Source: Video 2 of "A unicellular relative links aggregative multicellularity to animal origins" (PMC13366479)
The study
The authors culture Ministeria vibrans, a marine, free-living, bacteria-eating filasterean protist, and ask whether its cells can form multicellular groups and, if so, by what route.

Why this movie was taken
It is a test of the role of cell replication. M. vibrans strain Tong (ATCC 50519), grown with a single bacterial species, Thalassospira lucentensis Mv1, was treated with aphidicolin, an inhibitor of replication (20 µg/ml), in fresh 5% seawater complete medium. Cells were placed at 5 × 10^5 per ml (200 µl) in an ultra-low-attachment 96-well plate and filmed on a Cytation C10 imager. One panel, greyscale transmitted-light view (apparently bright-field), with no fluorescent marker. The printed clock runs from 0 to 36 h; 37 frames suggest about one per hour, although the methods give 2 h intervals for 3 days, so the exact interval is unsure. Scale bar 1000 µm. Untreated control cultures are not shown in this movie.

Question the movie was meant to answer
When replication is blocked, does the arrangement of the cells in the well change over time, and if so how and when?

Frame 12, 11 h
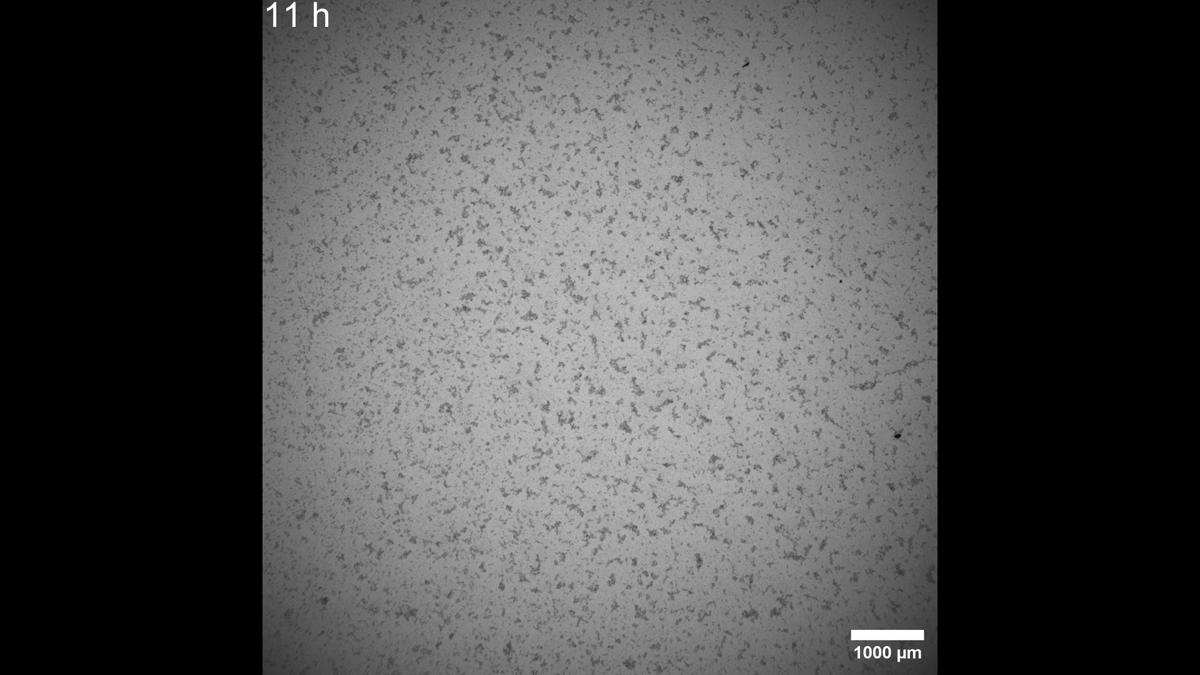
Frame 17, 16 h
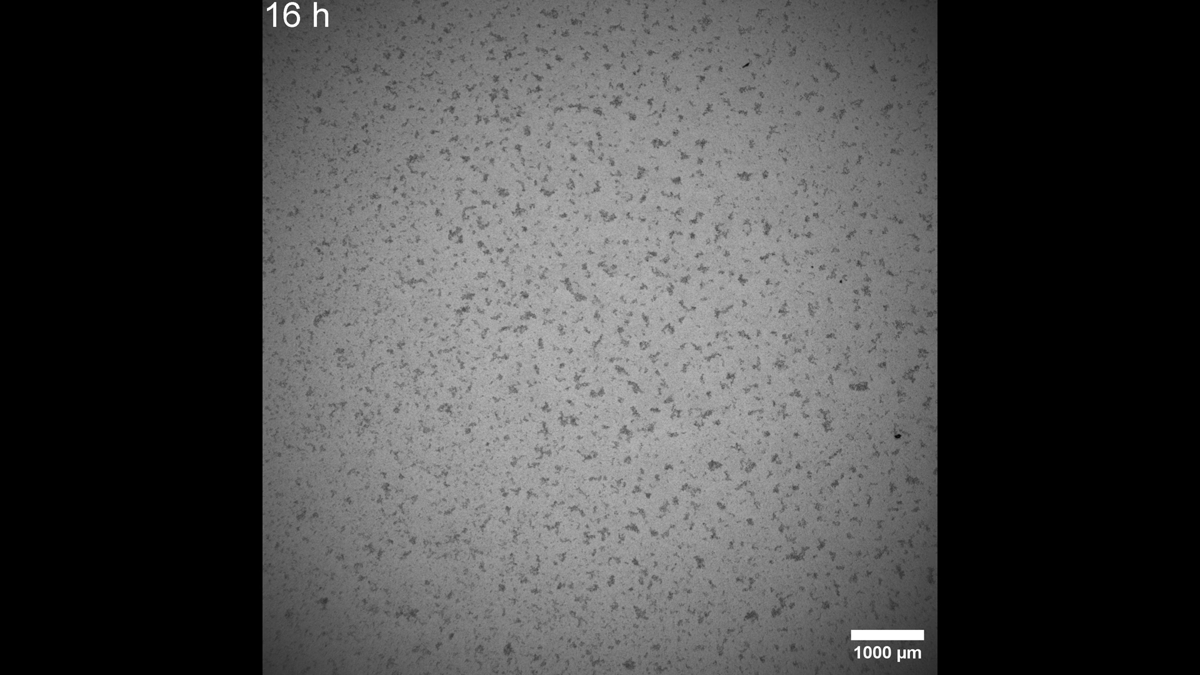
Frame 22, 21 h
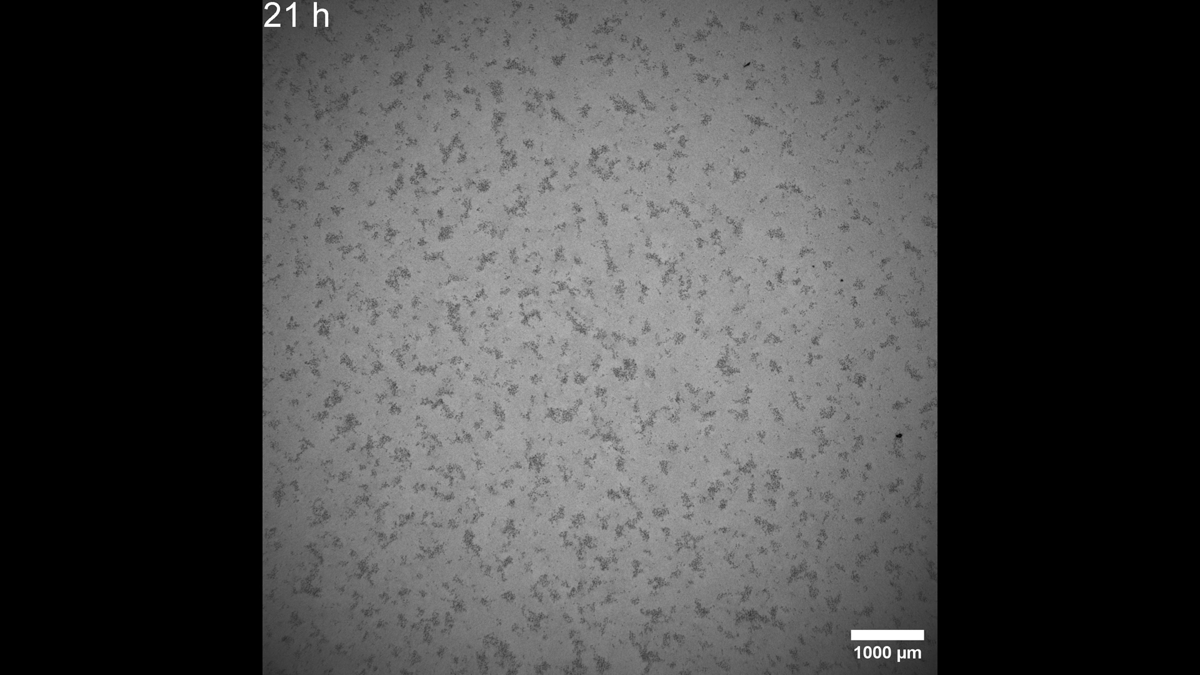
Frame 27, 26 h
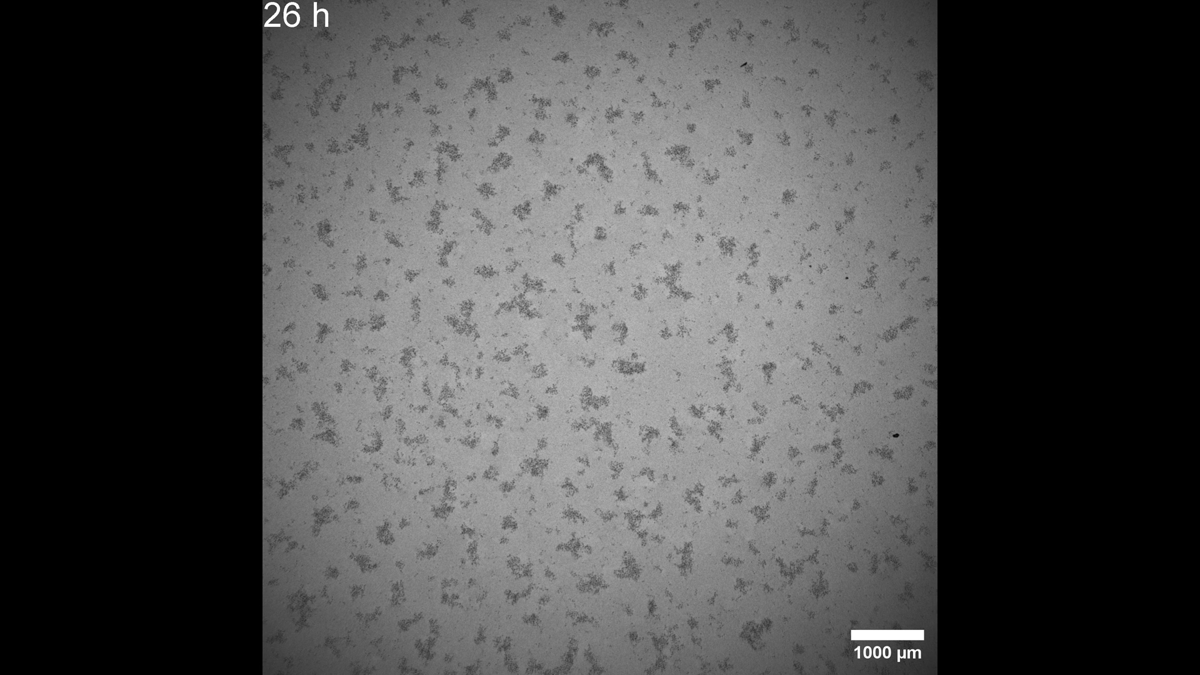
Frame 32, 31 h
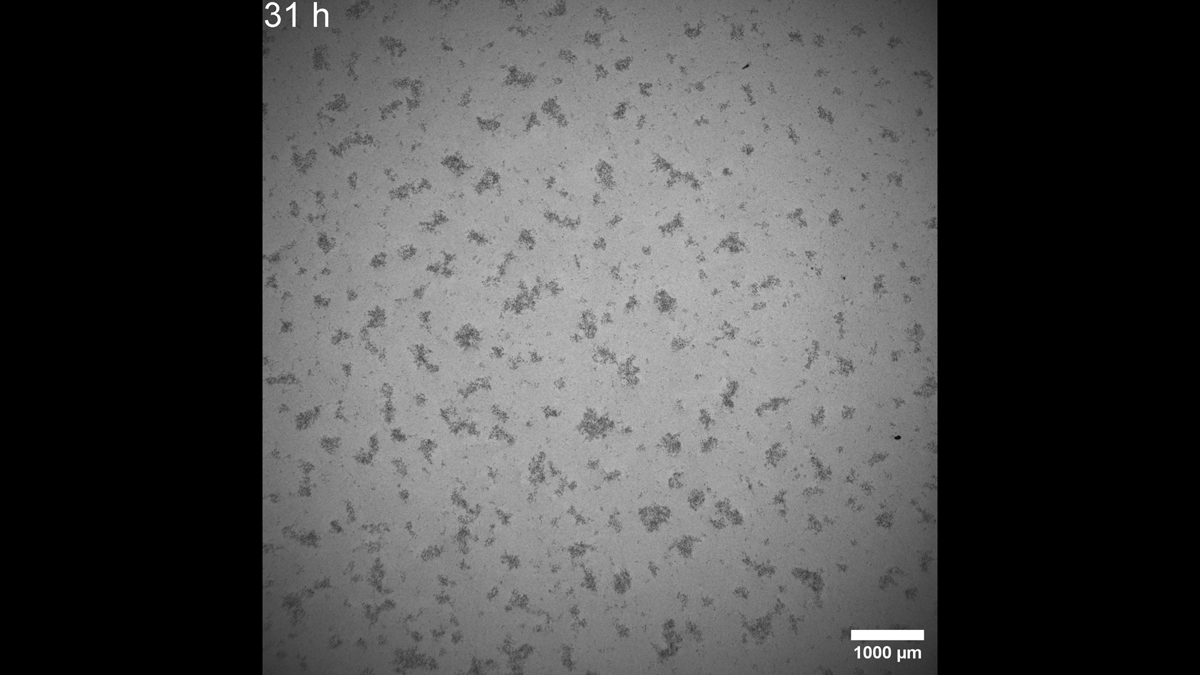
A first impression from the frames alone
Fixed clumps come loose together within about one hour and reassemble as larger, looser, grainy groups. Seen: the pattern is nearly unchanged up to frame 20 (19 h). In frame 21 (20 h) few clumps can be matched, separate objects are about 40% fewer, groups are larger and grainier, and clear gaps open, while the dark debris stays put. Coarsening then continues for hours, so focus alone cannot explain it. Division is far too slow for this and is supposed to be blocked. The earlier notes report the same switch in an untreated culture at 20-21 h, starting in one region. Inference: this is a shared change of state, such as release from the floor or a bacterial film, renewed cell motility, or a change in adhesion triggered by food, oxygen or a bacterial product. It turns many pinned clumps into a population that can merge. The background mentions no such threshold.

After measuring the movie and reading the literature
Stalled cell clumps suddenly release and regroup
In three of four filmed wells, small clumps of a bacteria-eating relative of animals stayed almost still for hours and then rearranged within one to four hours, at about the time the cloudy medium began to clear; whether the clearing causes the release is untested.

What causes the event is untested: none of these movies measures oxygen, bacteria or single-cell motion. What is seen is as follows.

Ministeria vibrans cells settle on a low-attachment floor and gather into small clumps. In the aphidicolin well, the pattern is nearly fixed from about 10 to 19 h (frame-to-frame correlation 0.76-0.88). In the next frame correlation collapses to about 0.15 in 20 of 20 sub-areas, while dark debris stays in place. Objects fall by a quarter in that hour and by a third in two; mean size rises by about 60%, and clumps turn from smooth to grainy. Whether clumps truly fall apart and reassemble, or shift and merge, cannot be told at one frame per hour.

Three of four testable wells switch. Untreated Tong (Video 1) does so at 19-21 h, lower right first. L27 with the same bacterium (Video 8) does so at 14-18 h; at 16 h two opposite corners have changed while the centre shows the old clumps. That argues against a jolt or refocus. In Video 8, however, object count rises at the switch, partly as contrast returns. Xenic L27 (Video 7) coarsens gradually, without a clear fixed phase.

In the three switching wells the medium darkens, as expected if bacteria accumulate, and begins to clear at or shortly before the switch. Areas that clear earlier release earlier in Video 8 (rho 0.70), more weakly in Video 1 (0.42), and not detectably in the main well. Against a simple trigger: Video 7 also clears, at 4-6 h, without a switch; brightness change just before release predicts nothing; a coarser grid shows no link in Video 1; and switched areas brighten more during the step, as they would if freed cells clear the medium. My preferred reading, that cells are held during a bacterial bloom and freed when it ends, is therefore about even odds. Oxygen, film loss and a bacterial product remain guesses.

The paper reports onset near 18 h, aggregation despite aphidicolin, mean area over time, and a later fall in bacteria. Its main figures were not supplied; the area step is probably in Fig. 3c. Bacterial reads in Fig. S4 vary too much at 24 h to help. Left as new are the fixed phase, rapid release, regional order and timing with clearing. The nearest outside result is Fonticula, where bacterial age gates germination before collectives form.

Decisive tests: minute-scale z-stacks with an oxygen sensor and labelled bacteria, staggered starts on one plate, and adding oxygen or spent medium to fixed wells.

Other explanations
1) Refocus, jolt or temperature event. For: abrupt, whole field in the main well; cells look sharper afterwards; no z-stack. Against: debris fixed (30); coarsening lasts hours; 2 of 3 switching wells change region by region (15, 32). 0.07.
2) Bacterial film lifts or tears and moves cells passively. For: smooth-to-grainy change, pale gaps (9, 32); paper stains film inside aggregates (18, 33). Against: no film visible in these movies; authors see none around filopodia by SEM (25). 0.25; overlaps the leading account.
3) Released cells graze and thereby clear the medium (reversed causation). For: switched areas brighten more during the step in 2 of 2 partly switched wells (30). Against: in Video 8 the minimum is at or before the local switch, but at 2 h steps this is weak. 0.35.
4) Cell-intrinsic timed programme. For: largest expression shift is 12-24 h (27). Against: L27 switches earlier and fronts appear; neither is decisive. 0.25.
5) Cell division. Against: replication inhibitor present in the main well, hourly change, count falls. <0.02.
Rivals 2-4 overlap and are not exclusive.

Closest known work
PMC13366479 (opened; source, nearest): same wells, aggregation onset near 18 h, bacterial rise and fall. What is left: the fixed phase, the rapid release, the regional order and its timing with clearing.
PMC9097593 (opened, 38; nearest outside it): Fonticula alba spores germinate only on bacteria at late stationary/death phase, then form motile collectives. Same: bacterial state gates a bacterivore's group behaviour. Differs: germination over days on lawns, not release of existing clumps.
PMC13171883 (opened in passages, 34): Capsaspora aggregates through endocytosed lipids and filopodial retraction; added cue, no bacterial bloom.
PMC3870316 (opened in passages, 35): Capsaspora regulated aggregation and, separately, detachment and encystment; no synchronous release tied to prey.
PMC8378850 (abstract only, 22): Dictyostelium aerokinesis and rings under self-made hypoxia; a lead for mechanism only.

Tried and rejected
Stage move or swapped field: rejected by fixed debris (30). Threshold artefact: 4 of 4 thresholds agree (30). Brightness reversal caused only by clumps darkening the field: clump-masked background still reverses (30), though the mask may miss thin cells. Spatial order in the main well: none found (30). Brightness change just before the switch as predictor: none (30). Coarse-grid timing in Video 1: no link (17). First debris search used too low a threshold, picked up clumps and was discarded (23). Searches on aggregation, prey depletion and oxygen found no direct precedent (21, 22, 28, 29, 36, 37, 39); they match only titles and abstracts in open papers.

